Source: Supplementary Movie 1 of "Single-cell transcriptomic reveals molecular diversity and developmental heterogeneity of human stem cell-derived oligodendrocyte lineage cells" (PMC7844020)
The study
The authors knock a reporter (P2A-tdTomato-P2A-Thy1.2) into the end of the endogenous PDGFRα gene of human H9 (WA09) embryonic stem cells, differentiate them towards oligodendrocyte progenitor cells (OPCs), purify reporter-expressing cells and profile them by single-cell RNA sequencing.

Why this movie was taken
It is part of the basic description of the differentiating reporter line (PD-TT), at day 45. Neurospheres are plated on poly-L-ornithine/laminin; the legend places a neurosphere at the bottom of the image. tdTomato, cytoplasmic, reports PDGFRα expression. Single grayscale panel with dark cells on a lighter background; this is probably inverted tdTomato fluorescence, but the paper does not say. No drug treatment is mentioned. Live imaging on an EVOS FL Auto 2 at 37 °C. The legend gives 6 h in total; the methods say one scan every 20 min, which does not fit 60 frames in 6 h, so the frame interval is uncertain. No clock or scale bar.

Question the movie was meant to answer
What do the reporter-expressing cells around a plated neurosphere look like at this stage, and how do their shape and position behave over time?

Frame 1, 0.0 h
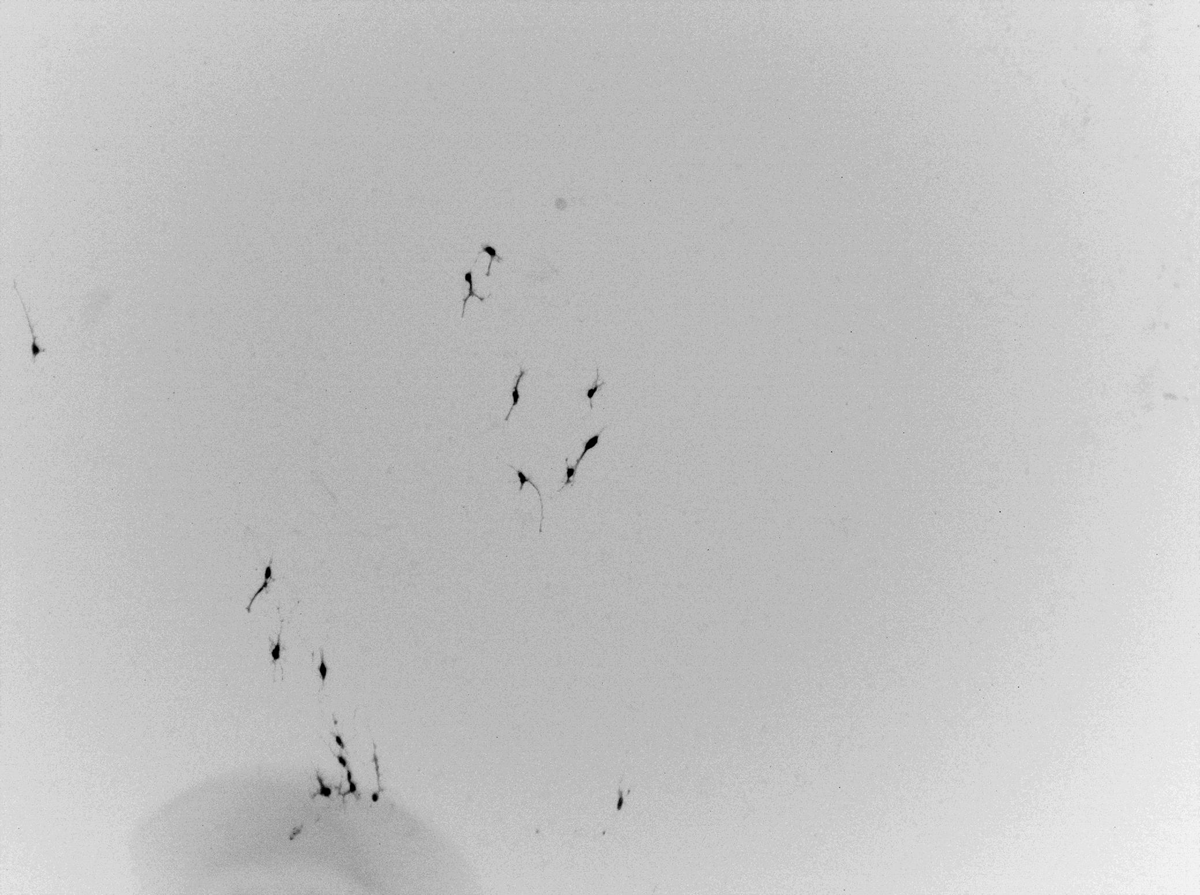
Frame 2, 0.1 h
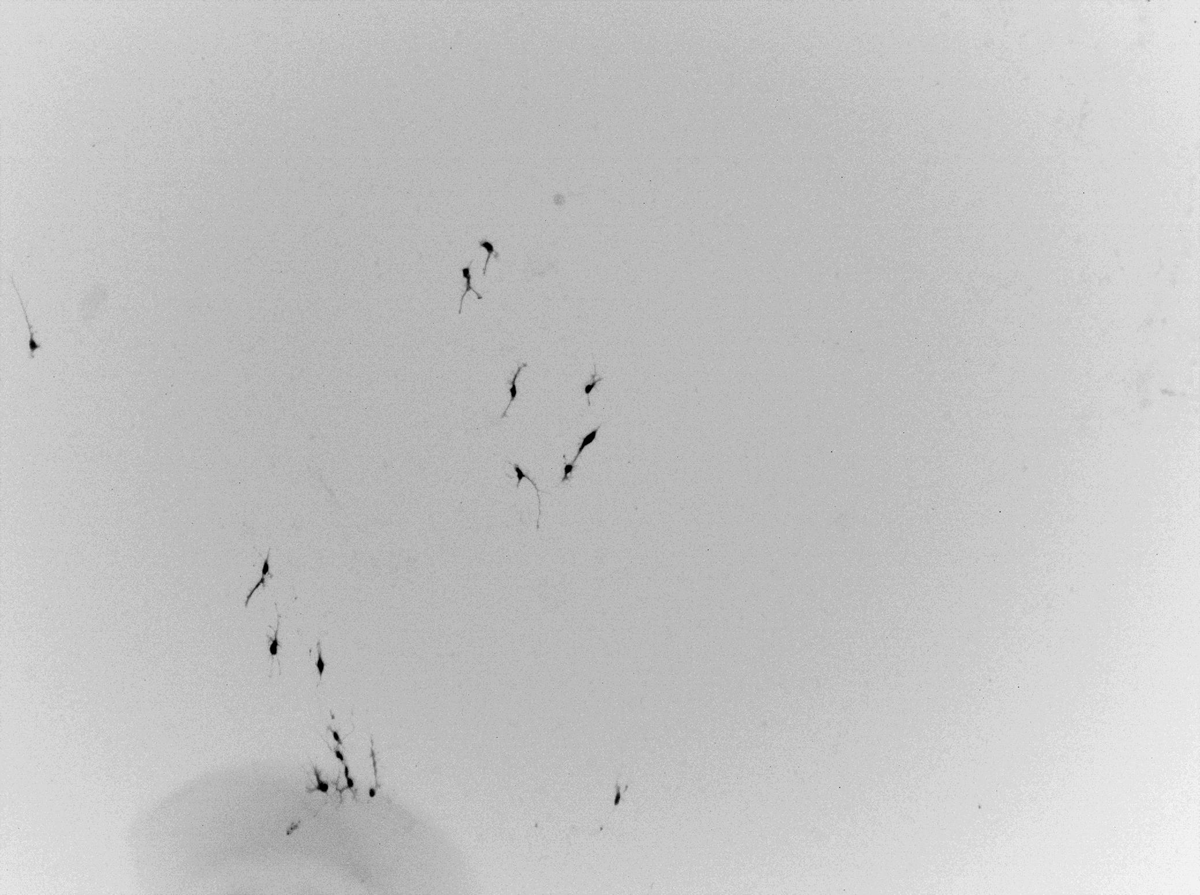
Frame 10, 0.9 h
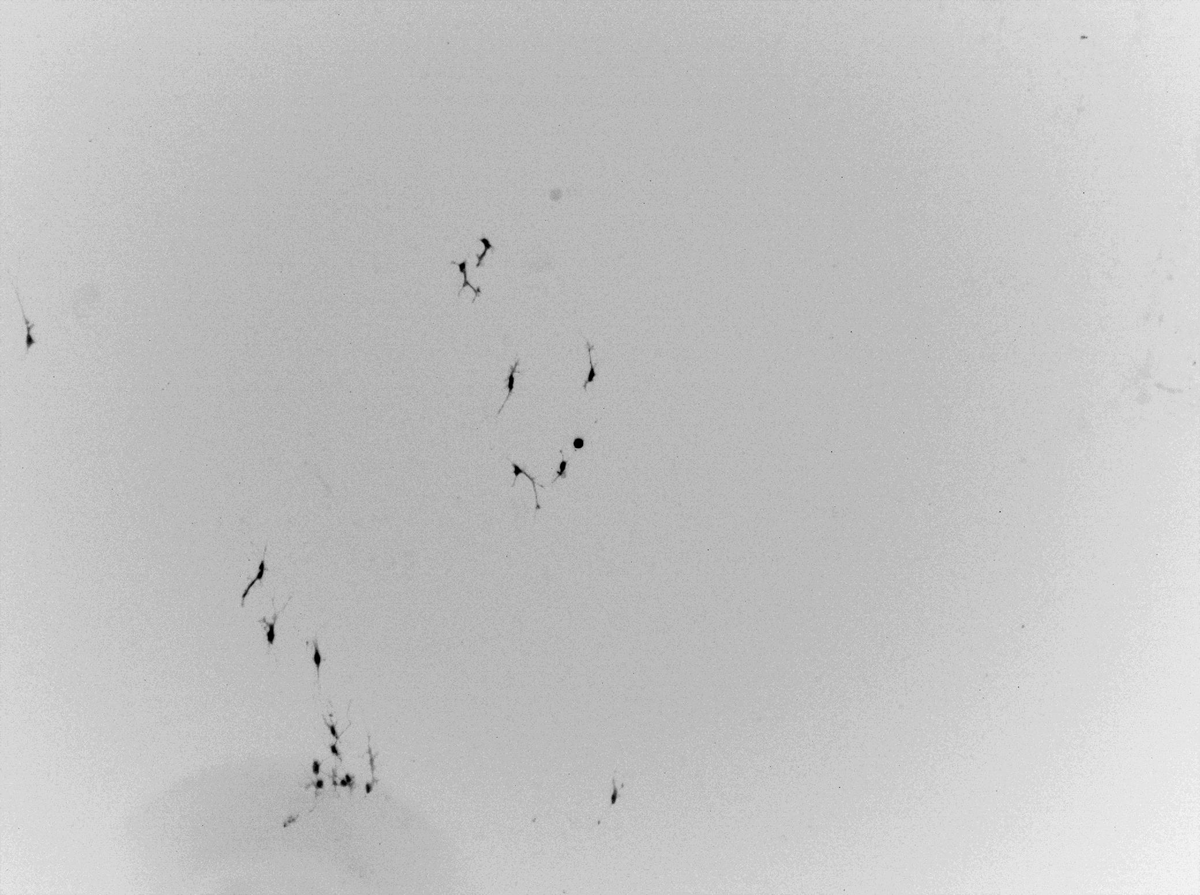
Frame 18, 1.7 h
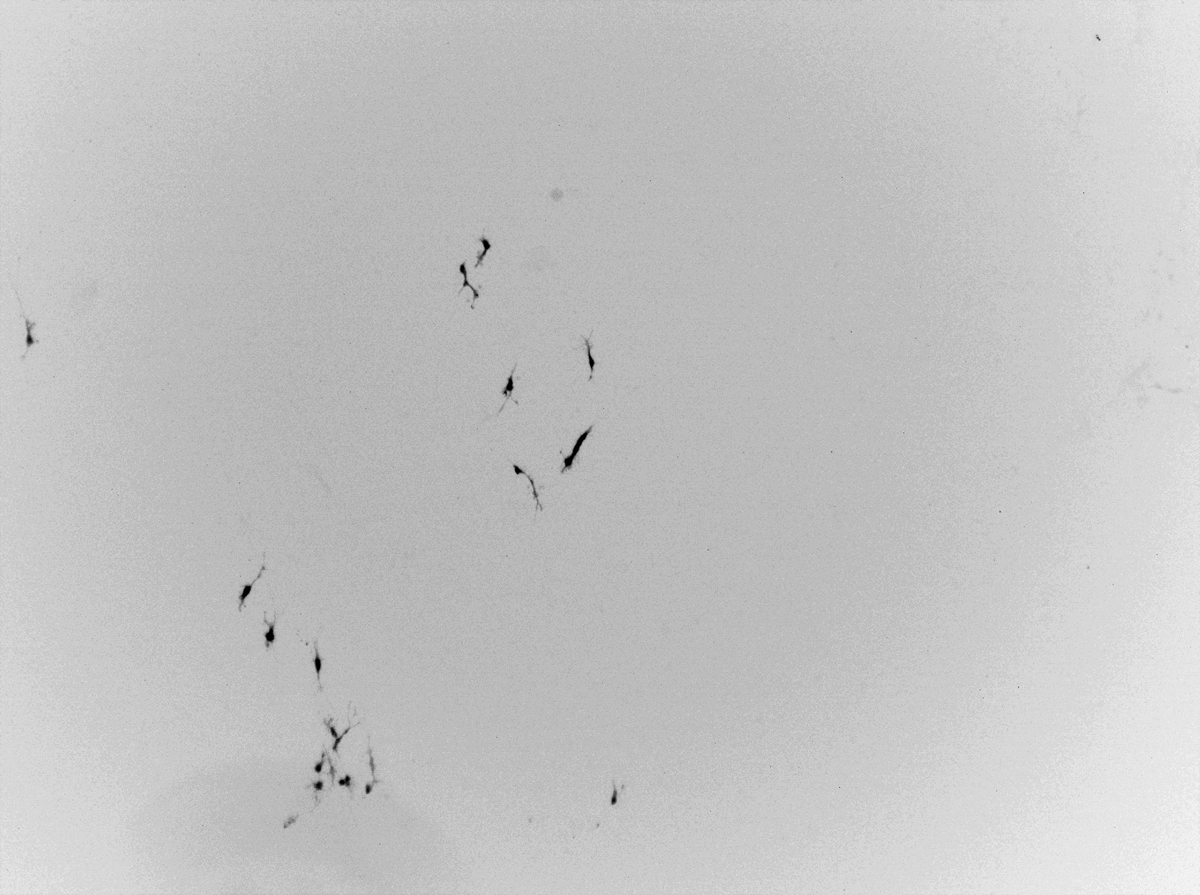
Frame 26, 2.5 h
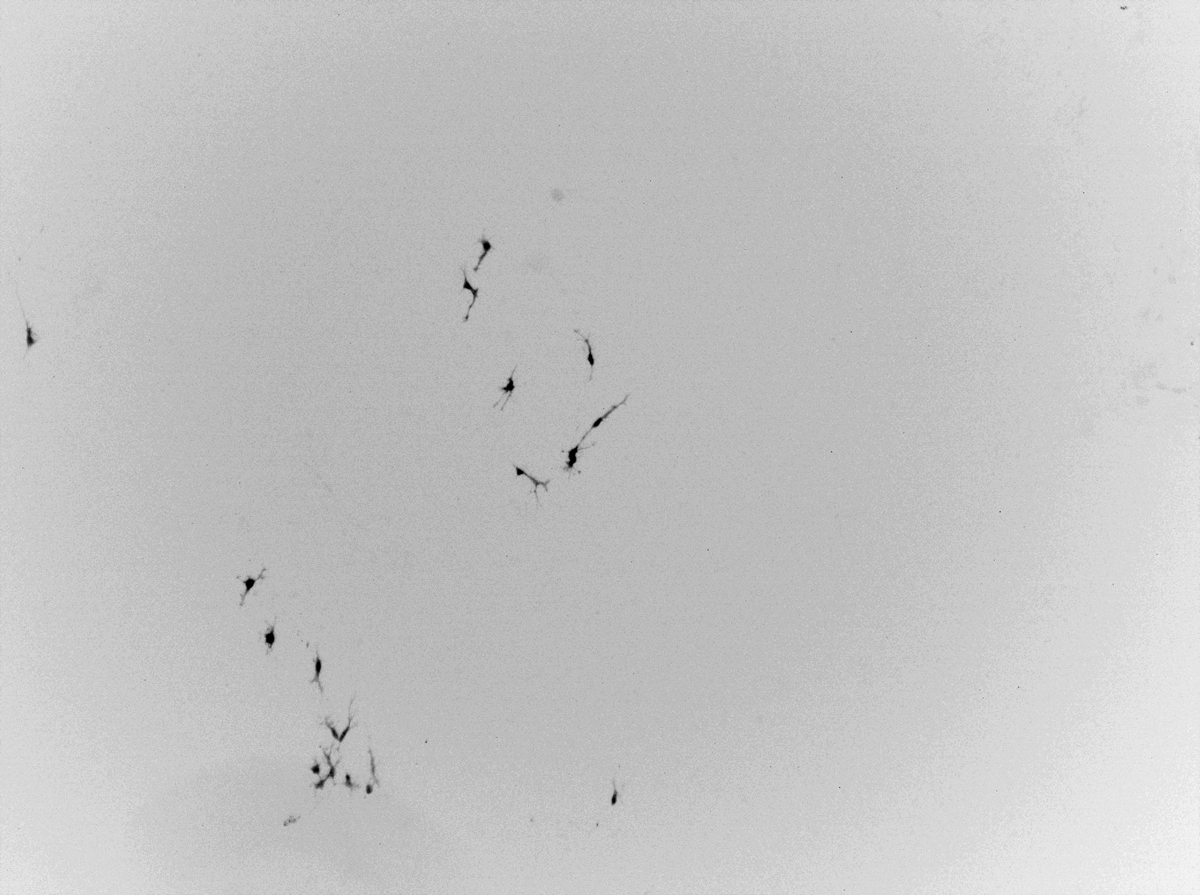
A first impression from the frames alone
A migration axis appears to survive mitosis: mother's long axis, division axis and daughter's exit path lie along the same line. Frames show the mother as a spindle whose outer process points away from the sphere. It rounds into a process-free sphere (about 0.8 h) and splits with daughters lying roughly along the former spindle axis (1.5 h). By 2.0-2.5 h a slim cell leaves along nearly that line, in the direction of the mother's old outer process. Established: in other adherent cells, retraction fibres and adhesion memory can orient the spindle and guide daughter re-spreading. Inference: a human PDGFRα-reporter progenitor may store its polarity through rounding, so division adds a cell to the migration path rather than resetting direction. Alternatives are an unlabelled track under the cell, or a neighbour on the inner side that leaves only the outer side free.

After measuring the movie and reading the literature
One dividing progenitor's daughter retraces mother's old process
In one division (1 of 1 clean division in this movie), a human oligodendrocyte-lineage cell rounded up and split and a daughter then left along its mother's old arm, but divisions in the second movie do not reliably do this and an unlabelled radial mat could explain it.

First, what stands against the claim. As a rule it fails in the other movie: in Movie 2 the mother's axis predicted the division axis within 10 degrees in 3 of 7 divisions (p=0.105), the division axis predicted the daughters' later axis in 1 of 6 (p=0.36), and the mother's axis predicted the daughters' later axis in 1 of 3. That movie is older and more crowded. The tests that would separate memory from substrate (membrane label, uniform laminin, isolated mothers) cannot be run here.

What remains is one division, 1 of 1 in Movie 1. A slender reporter-positive progenitor with its body at 51-54 degrees rounded into a smooth sphere for six frames and split at frame 15. Anaphase was not on her line: the doublet lay at 67-75 degrees, then swung to 63-65 and 58-60 as the daughters respread. The sphere's weak elongation beforehand was further off, 79-102. Nor had the mother been migrating: her early displacement equals the stage drift of other cells, and she then pulled inward. One daughter left, at about 46 degrees curving to 40; the other stayed.

The close match is to the mother's process. Old tip (602,418), new tip (600,417); the two ridges are 0.8-1.6 pixels apart. The first reader missed a bright bead that ran inward from the old tip in frames 9-11, under 1 pixel from where the daughter's process later grew; the empty field held no such peak in frames 8-11. I infer that it rode on a thin tether. No line was visible in frames 12-14.

That retraction fibres survive mitosis and guide respreading is known in other adherent cells (PMC7614879), so this is a new example of a known kind: one human PDGFRa-reporter progenitor, with one daughter travelling beyond the footprint.

Two rivals are not excluded. The paper's own figures show a dense radial unlabelled mat around day-45 spheres; this cell's axis equals its radial bearing, nine other outlying cells are a median 14 degrees off radial, and non-dividing cells keep their axis too, with a median change of 5.3 degrees over 14 frames. And a neighbour sits on the same line on the inner side, at 54-57 degrees.

The source paper says only that these cells divide and migrate. My reading: in this one cell the daughter retraced its mother's process, probably along a line outside the cell body, fibre or substrate. Guidance by that line is inferred, and internal storage of polarity is not shown.

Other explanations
1. Unlabelled radial substrate, not cell memory (at least as likely as a fibre; can coexist with it). For: Supplementary Fig. 1h, day 45, shows a dense, radially aligned unlabelled mat, and Fig. 2a (day 80) shows the same; with processes this cell's axis is 56-58 deg against a radial bearing of 55-56; 9 other outlying cells at f1 are a median 14 deg off radial; non-dividing outlying cells change axis by a median of only 5.3 deg over 14 frames (307 overlapping cell-intervals from few cells), so keeping an axis is ordinary here. Against: 3 of those 9 are 25-78 deg off radial.
2. Neighbour on the inner side leaves only the outer side free (about 30% as the main cause). For: neighbour-to-mother bearing 54-57 deg, collinear with the exit; the inner daughter stays. Against: crowding predicts a half-plane, not retracing within 2 px.
3. Chance (about 10-15%). None of the Movie 2 comparisons differs significantly from random.
4. Wrong identity, the neighbour leaves (under 5%). The outer body can be followed from the doublet; the inner clump keeps about 1.7 times its area.
5. Drift, focus or splice (rejected). Other cells shift only about 1-4 px between f5 and f19; the late darkening and process loss follow the event.

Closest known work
Nearest opened: PMC7614879, MCF10A epithelial cells; states, with earlier citations, that retraction fibres persist in mitosis, orient the spindle and guide daughters to respread into the mother's footprint. Same principle. Left as new: only one example in a human PDGFRa-reporter progenitor, with a bead on the line and one daughter going on beyond the footprint.
- PMC7619237 (opened): elongated endothelial, neural crest and other mesenchymal-like cells keep their shape through 'isomorphic' mitosis. Differs: this cell rounds fully.
- PMC10553821 (opened): newborn skin mesenchymal cells migrate fast and persistently after division, aligned with tissue tension. Similar coupling, external cue.
- PMC7521479, PMC4910015 (abstracts only): interphase axis or edge retraction and the spindle axis.
- PMC6104045 (abstract only): asymmetric fate in mouse OPC division, not geometry.
No report in human OPCs found in checks (titles and abstracts only).

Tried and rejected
- Second division in Movie 1 near the sphere: cells overlap, not used.
- Automatic division finders for Movie 2, round-then-doublet segmentation and template matching: mostly false positives, though the template scan recovered two divisions I could see. Strict round-object detection with visual review gave about a dozen. Selection was by eye and not blind.
- K excluded (mother merged with other cells); L and M (neighbours overlap); B, E and G have no measurable pre-mitotic axis.
- Pre-mitotic axes of A and F rest on only mildly elongated bodies (ratio about 1.5).
- Fibre visible in f12-14: not found.
- Empty-field control for the bead masks an 18 px zone around cells, so it does not test debris shed close to a cell.

